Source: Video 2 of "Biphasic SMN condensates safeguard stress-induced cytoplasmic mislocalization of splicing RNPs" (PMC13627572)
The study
The authors ask how the SMN protein complex, which helps assemble the RNA-protein particles of the splicing machinery, responds to acute stress that increases molecular crowding in cultured cells. They use hyperosmotic sucrose or mechanical stress. SMN is present in the cytoplasm and in the nucleus, where it can be concentrated in Cajal bodies; no structures are labelled in the frames.

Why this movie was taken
It is the mechanical stress test. Live human IMR90 lung fibroblasts stably express eYFP-SMN (green; shows where the tagged SMN is). Cells in a glass-bottom dish were covered with low-melting agarose and squeezed between a magnet on the agarose and another below the dish. Imaging began immediately after the setup was placed in a Keyence microscope: one image every 10 s for 180 s (19 frames). Single panel, one channel; no clock or scale bar is visible in the frames shown, and no unstressed control is shown alongside.

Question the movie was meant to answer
Does the distribution of eYFP-SMN within the cells change during mechanical stress, and if so, where, how and how soon?

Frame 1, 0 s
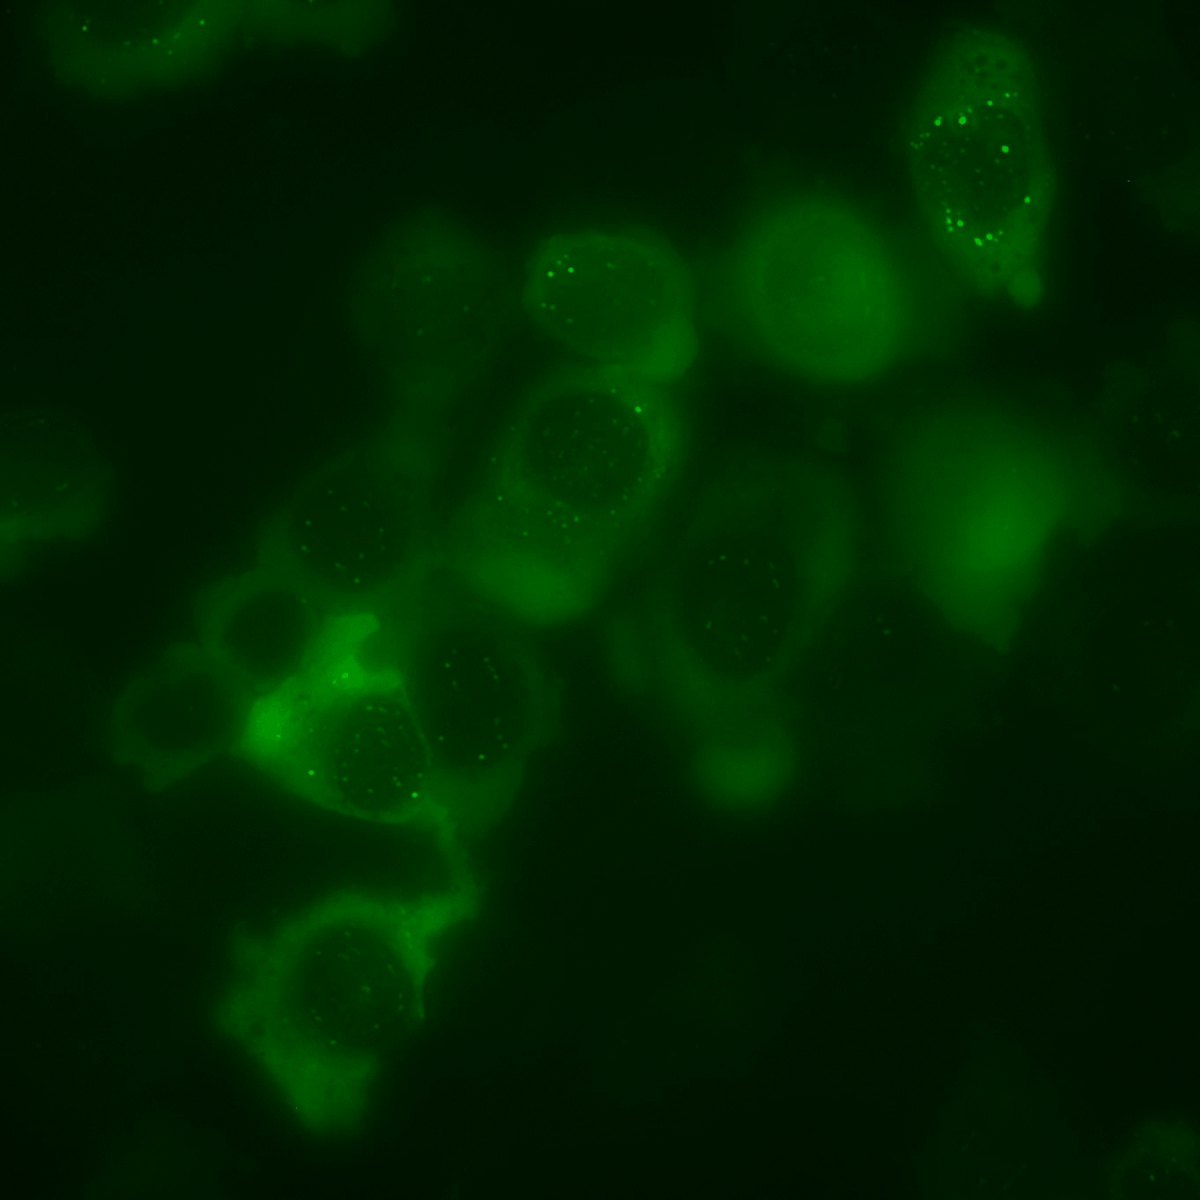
SMN, with its Gemin partners, works mainly in the cytoplasm, where the complex loads Sm proteins onto small nuclear RNAs. The resulting particles are then imported into the nucleus, and SMN can accompany them to Cajal bodies. Part of the cytoplasmic pool is dispersed, and part can gather into small granules. Squeezing the fibroblasts could deform them and force out water, concentrating their contents, so the experiment asks whether crowding pushes dispersed SMN into condensates or moves it between compartments.

At this point most eYFP-SMN is dispersed through the cytoplasm, which glows around darker, oval nuclei, and its level differs widely between cells. Many cells already hold fine puncta, and one isolated cell carries larger, brighter granules clustered around its nucleus. Numerous small dots and short streaks lie within the nuclear outlines; they are more plentiful than the few Cajal bodies a nucleus usually has, and in widefield some may sit in cytoplasm above or below it. The streaks probably reflect movement during the exposure. Several cells are blurred because they lie at other heights, so missing puncta there mean little.

Compression preceded imaging, so this is the earliest recorded state rather than an unstressed baseline; some of these granules may already be a response.

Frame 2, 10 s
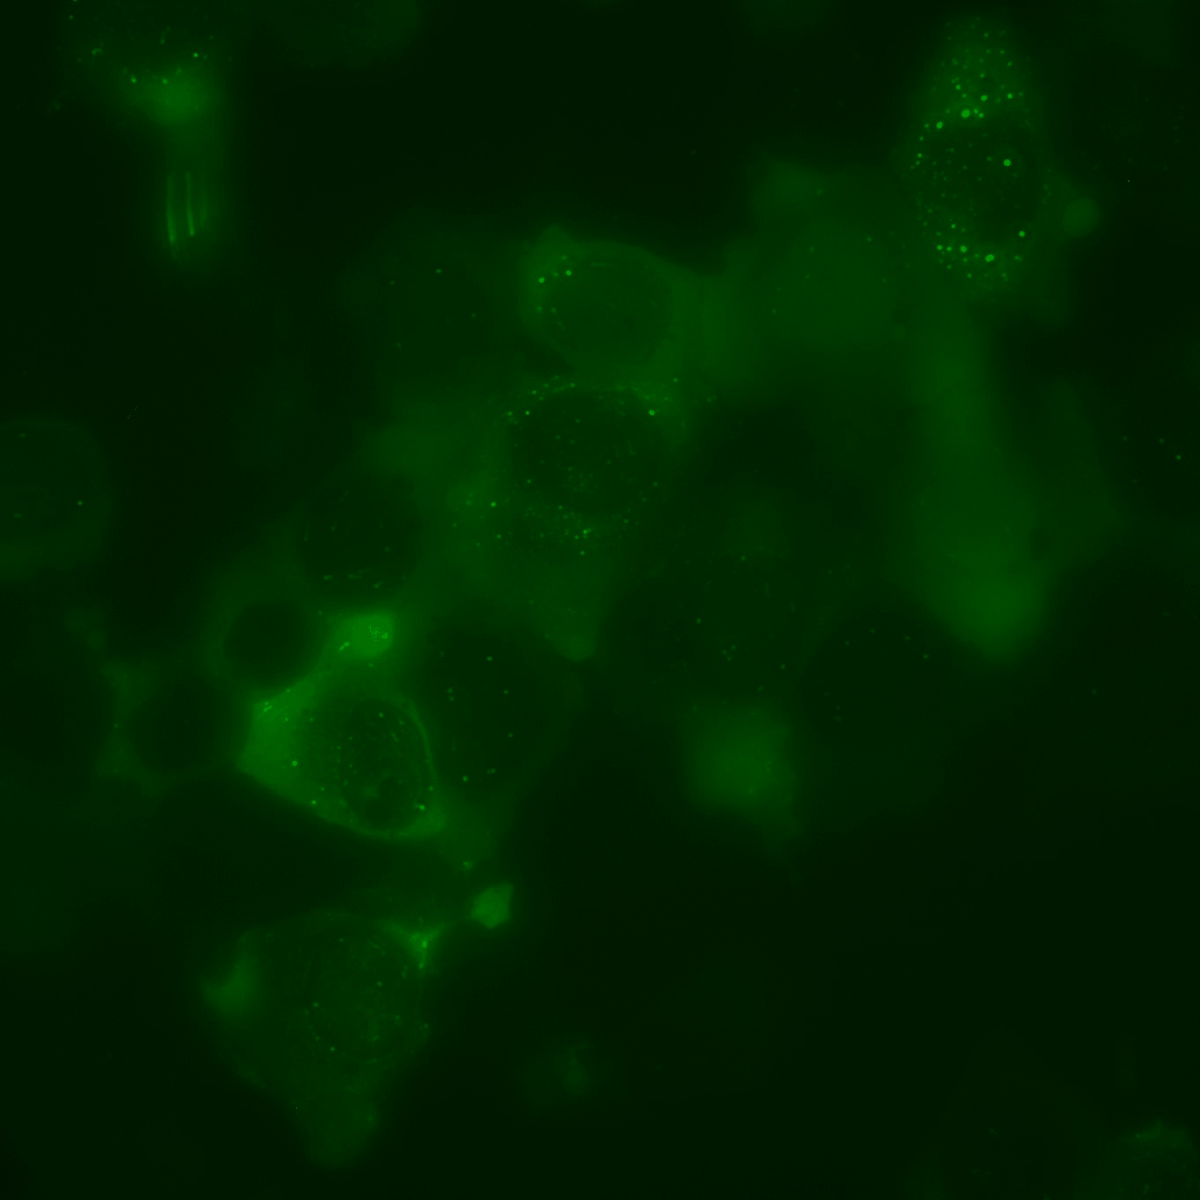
The squeezed fibroblasts are being flattened and sheared, and in some of them more of the SMN now appears as granules. The rounded cell in the middle of the group has lost its bright dome and looks thin and spread, a neighbour has stretched into a long shape, and the cytoplasmic bridge to the lowest cell has thinned, leaving a bright knot.

In the isolated granular cell, eYFP-SMN now forms many more puncta at both ends of the nucleus, over dimmer cytoplasm. The central cell also shows more perinuclear dots, while the few large granules in the cell above it persist. Crowding may be driving dispersed SMN to condense within seconds, as expected if preformed complexes need only cluster. However, thinner cells give less widefield haze and bring more granules into focus, so flattening alone could explain part of both changes. The nuclei show no clear gain of SMN, so the change is mainly cytoplasmic.

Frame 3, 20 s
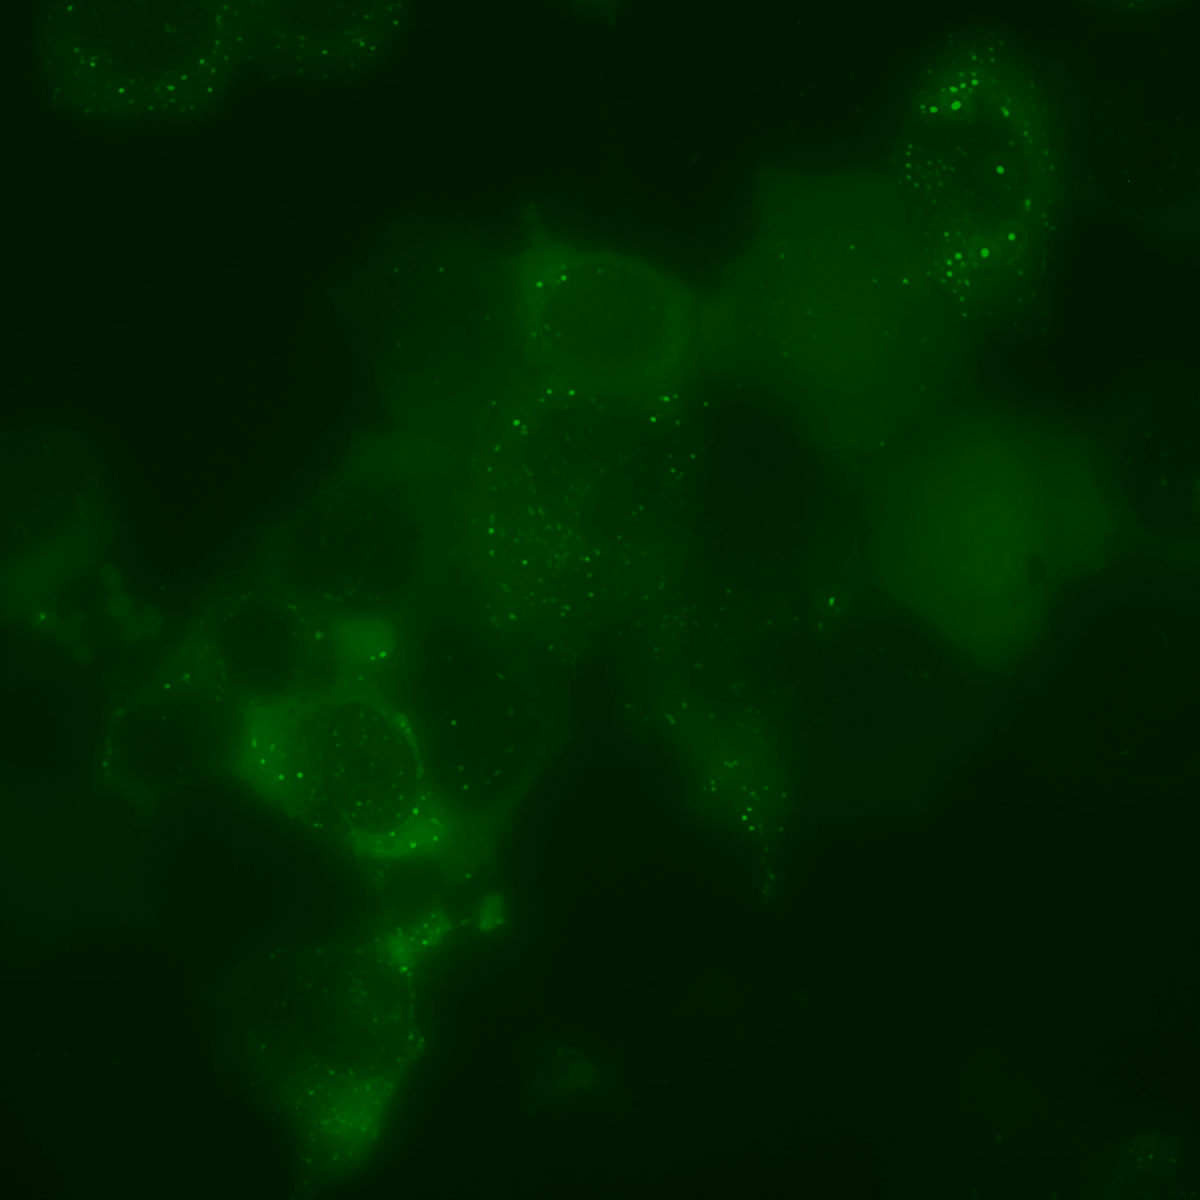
SMN is now granular in more of the squeezed cells, still mainly in the cytoplasm, which fits crowding driving dispersed complexes to condense within about 20 s. The best evidence is the bright cell above the lowest one: its nuclear edge was already sharp at 10 s, yet its cytoplasm has gained distinct eYFP-SMN puncta, about two-thirds more than at 10 s, over a somewhat dimmer background. The knot beside the lowest cell has also resolved into dots, and the central cell has about twice as many puncta, most of them below its nucleus.

Puncta also appear in the lowest cell's far end and in a tapering neighbour of the central cell, but both were blurred before, so focus may explain these. In the isolated granular cell the larger granules have regrouped, while small puncta keep increasing, including a new patch beside and over the nucleus.

The cells are still moving under load: the stretched neighbour is broad again, so its elongation was transient. Nuclei show no clear gain of SMN, and two thick, blurred cells still look mostly diffuse.

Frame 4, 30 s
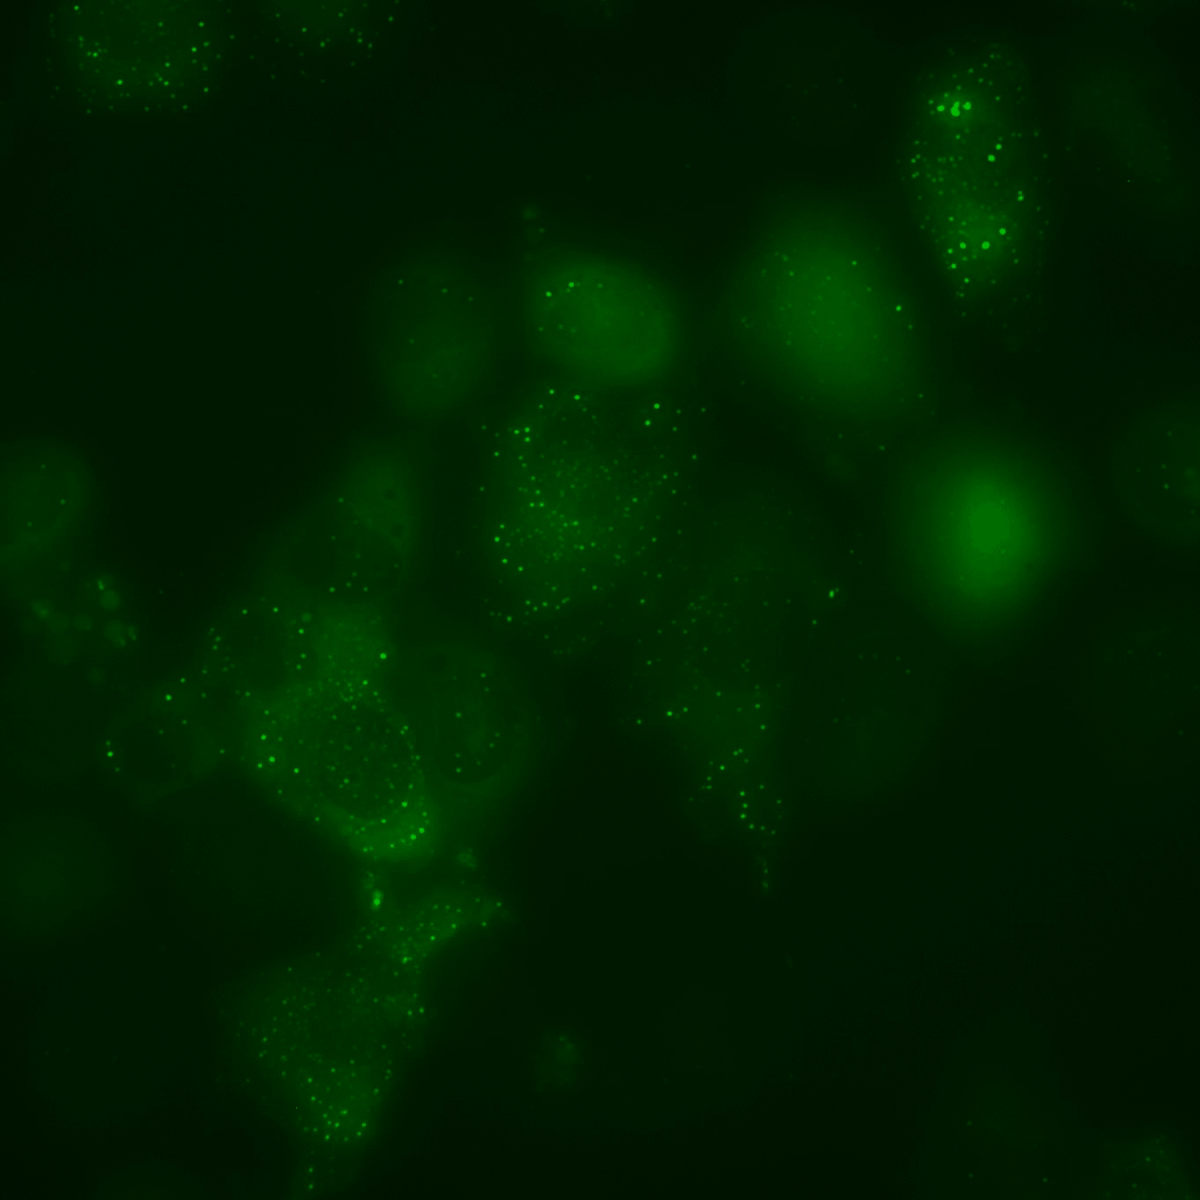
SMN makes its steepest shift into granules here, as several cells recoil from a flattened shape into compact domes. The number of distinct eYFP-SMN puncta rises by more than half in 10 s, to over three times the count at 0 s. The two thick cells and the cell above the central one have drawn in their thin margins, and the connection between two of them is gone, so the load has probably eased or shifted, or the cells are contracting. Their glow is brighter, probably because a taller cell stacks more of it in the light path. The dark nuclear areas have filled in there, in the upper-left cell and in the isolated granular cell; overlying cytoplasm explains this more simply than nuclear import.

The central cell gains many small puncta despite added haze, and the isolated cell gains some, which weakens flattening as the whole explanation. The bright cell above the lowest one, which keeps a dark nucleus, also gains many, consistent with dispersed SMN condensing. Yet the granules have gained far less light than this cell and its surroundings have lost since 0 s, so most of that dimming reflects thinning or spreading. The lowest cell also becomes more granular, though focus may contribute. The most domed cell still shows almost no puncta, but blur could hide them.

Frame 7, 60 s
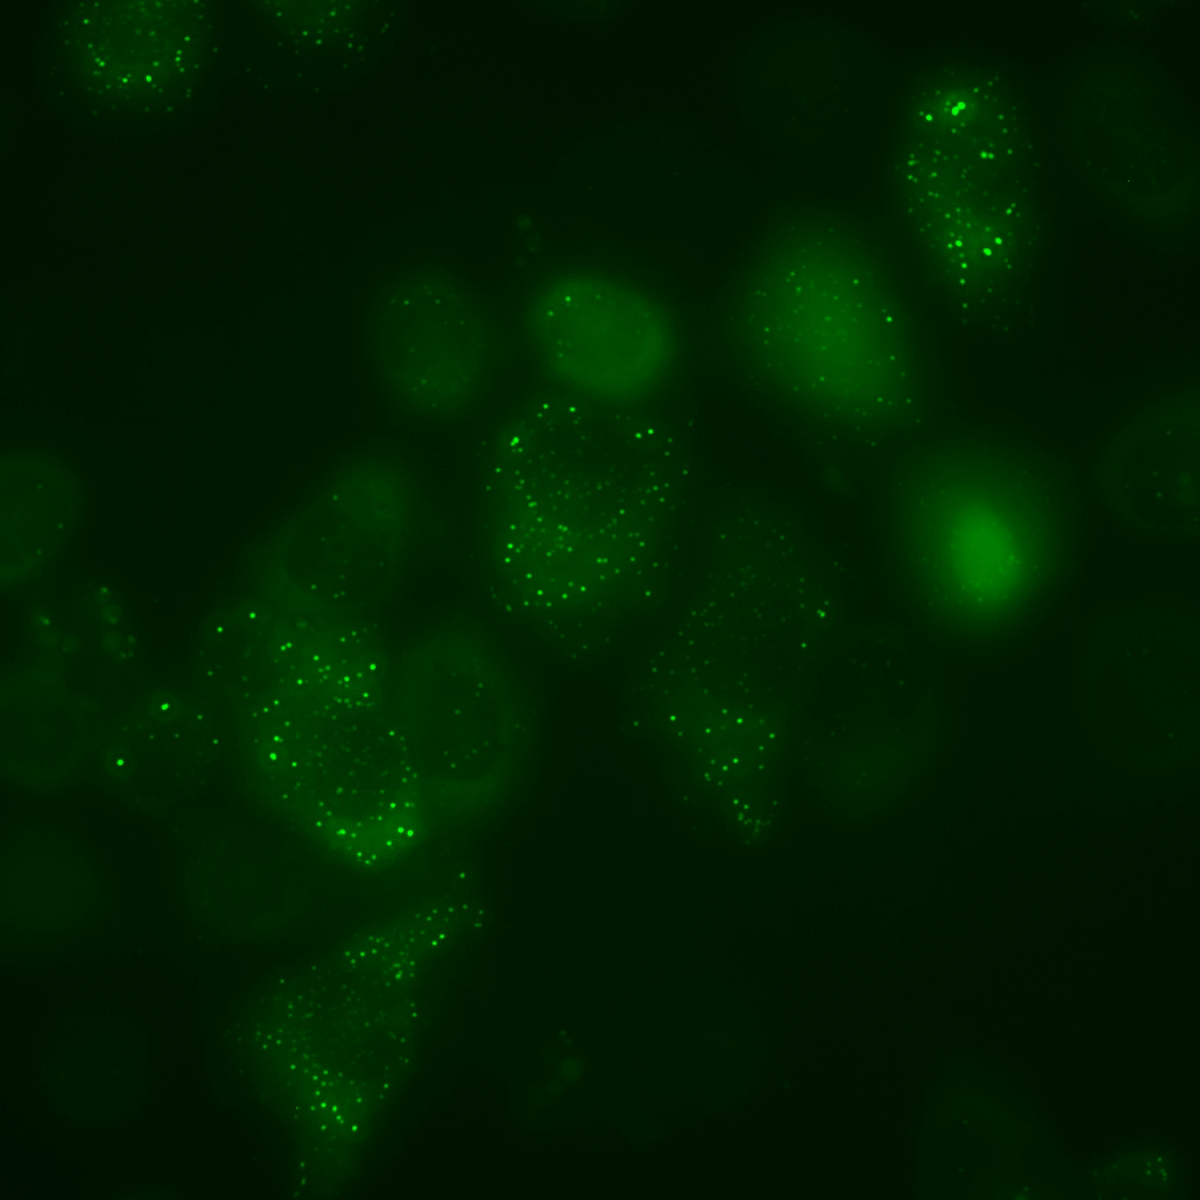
SMN is now gathering into brighter, more distinct cytoplasmic granules, a gradual change over these 30 s in which existing puncta brighten more than new ones appear. It is clearest in the bright cell above the lowest one, where strong eYFP-SMN puncta emerge over the formerly hazy region above the nucleus: the light held in its granules nearly doubles while total light from the area barely changes. This is redistribution rather than new SMN. The central and lowest cells also gain contrast between granules and cytoplasm.

Continued recruitment of dispersed SMN fits this, and merging has begun to contribute. At one side of the bright cell, two adjacent granules at 50 s are replaced at 60 s by one spot about as bright as the pair together, as expected of fusion, although granules overlapping at different heights could look alike.

Several cells are still drawing in: the isolated cell narrows and the tapering neighbour retracts its tail. Retraction or water loss could each do this, and water loss would add crowding.

The response is uneven. The thick cell beside the isolated one shows more puncta, whereas the cell above the central one remains mostly diffuse with few granules. The most domed cell now shows faint dots around its core, so blur probably hid some earlier. Shifting focus may contribute elsewhere too, as new nuclear outlines appear in dim cells. No clear nuclear gain of SMN accompanies the change.

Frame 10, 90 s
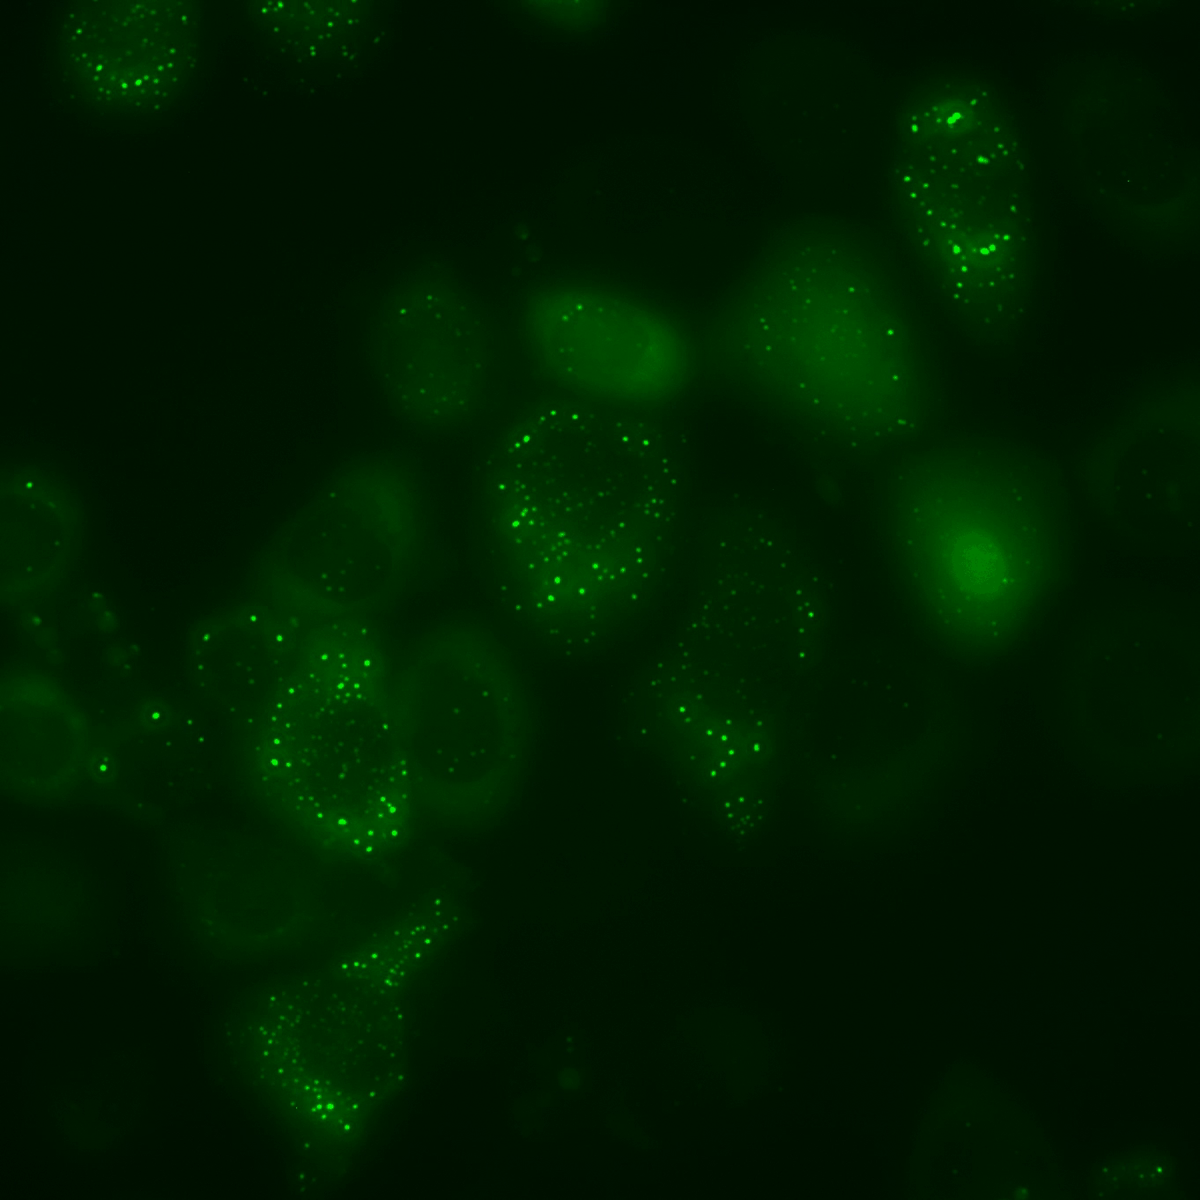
SMN's granular state is now coarsening in the responding cells: brighter cytoplasmic granules stand out, although the total number of puncta has not yet fallen. In the central and isolated cells, the haze over the nuclear region fades while perinuclear eYFP-SMN granules strengthen, and in the tapering neighbour larger granules stand out along its shrinking tail. Continued recruitment, merging, or loss of small condensates to larger ones could each do this.

Merging is visible in the central cell, where two granules below the nucleus join between 70 and 80 s into one elongated spot that is rounder by 90 s and about as bright as the pair together. Contact alone is not proof: at one end of the isolated cell's nucleus, a pair touching at 60 s is apart at 70 s and in contact again from 80 s.

Most of the gain comes after 70 s, when many cells briefly look softer, so refocusing probably contributes; nuclear outlines also sharpen in dim cells that form few granules.

The most domed cell's bright core narrows and more peripheral puncta appear, fitting a change in height or focus, or condensation. Its core stays bright, but overlying cytoplasm cannot be separated from nucleus. The cell above the central one elongates yet remains mostly diffuse, so deformation alone does not predict granularity. Where nuclei are dark, they show no clear SMN gain.

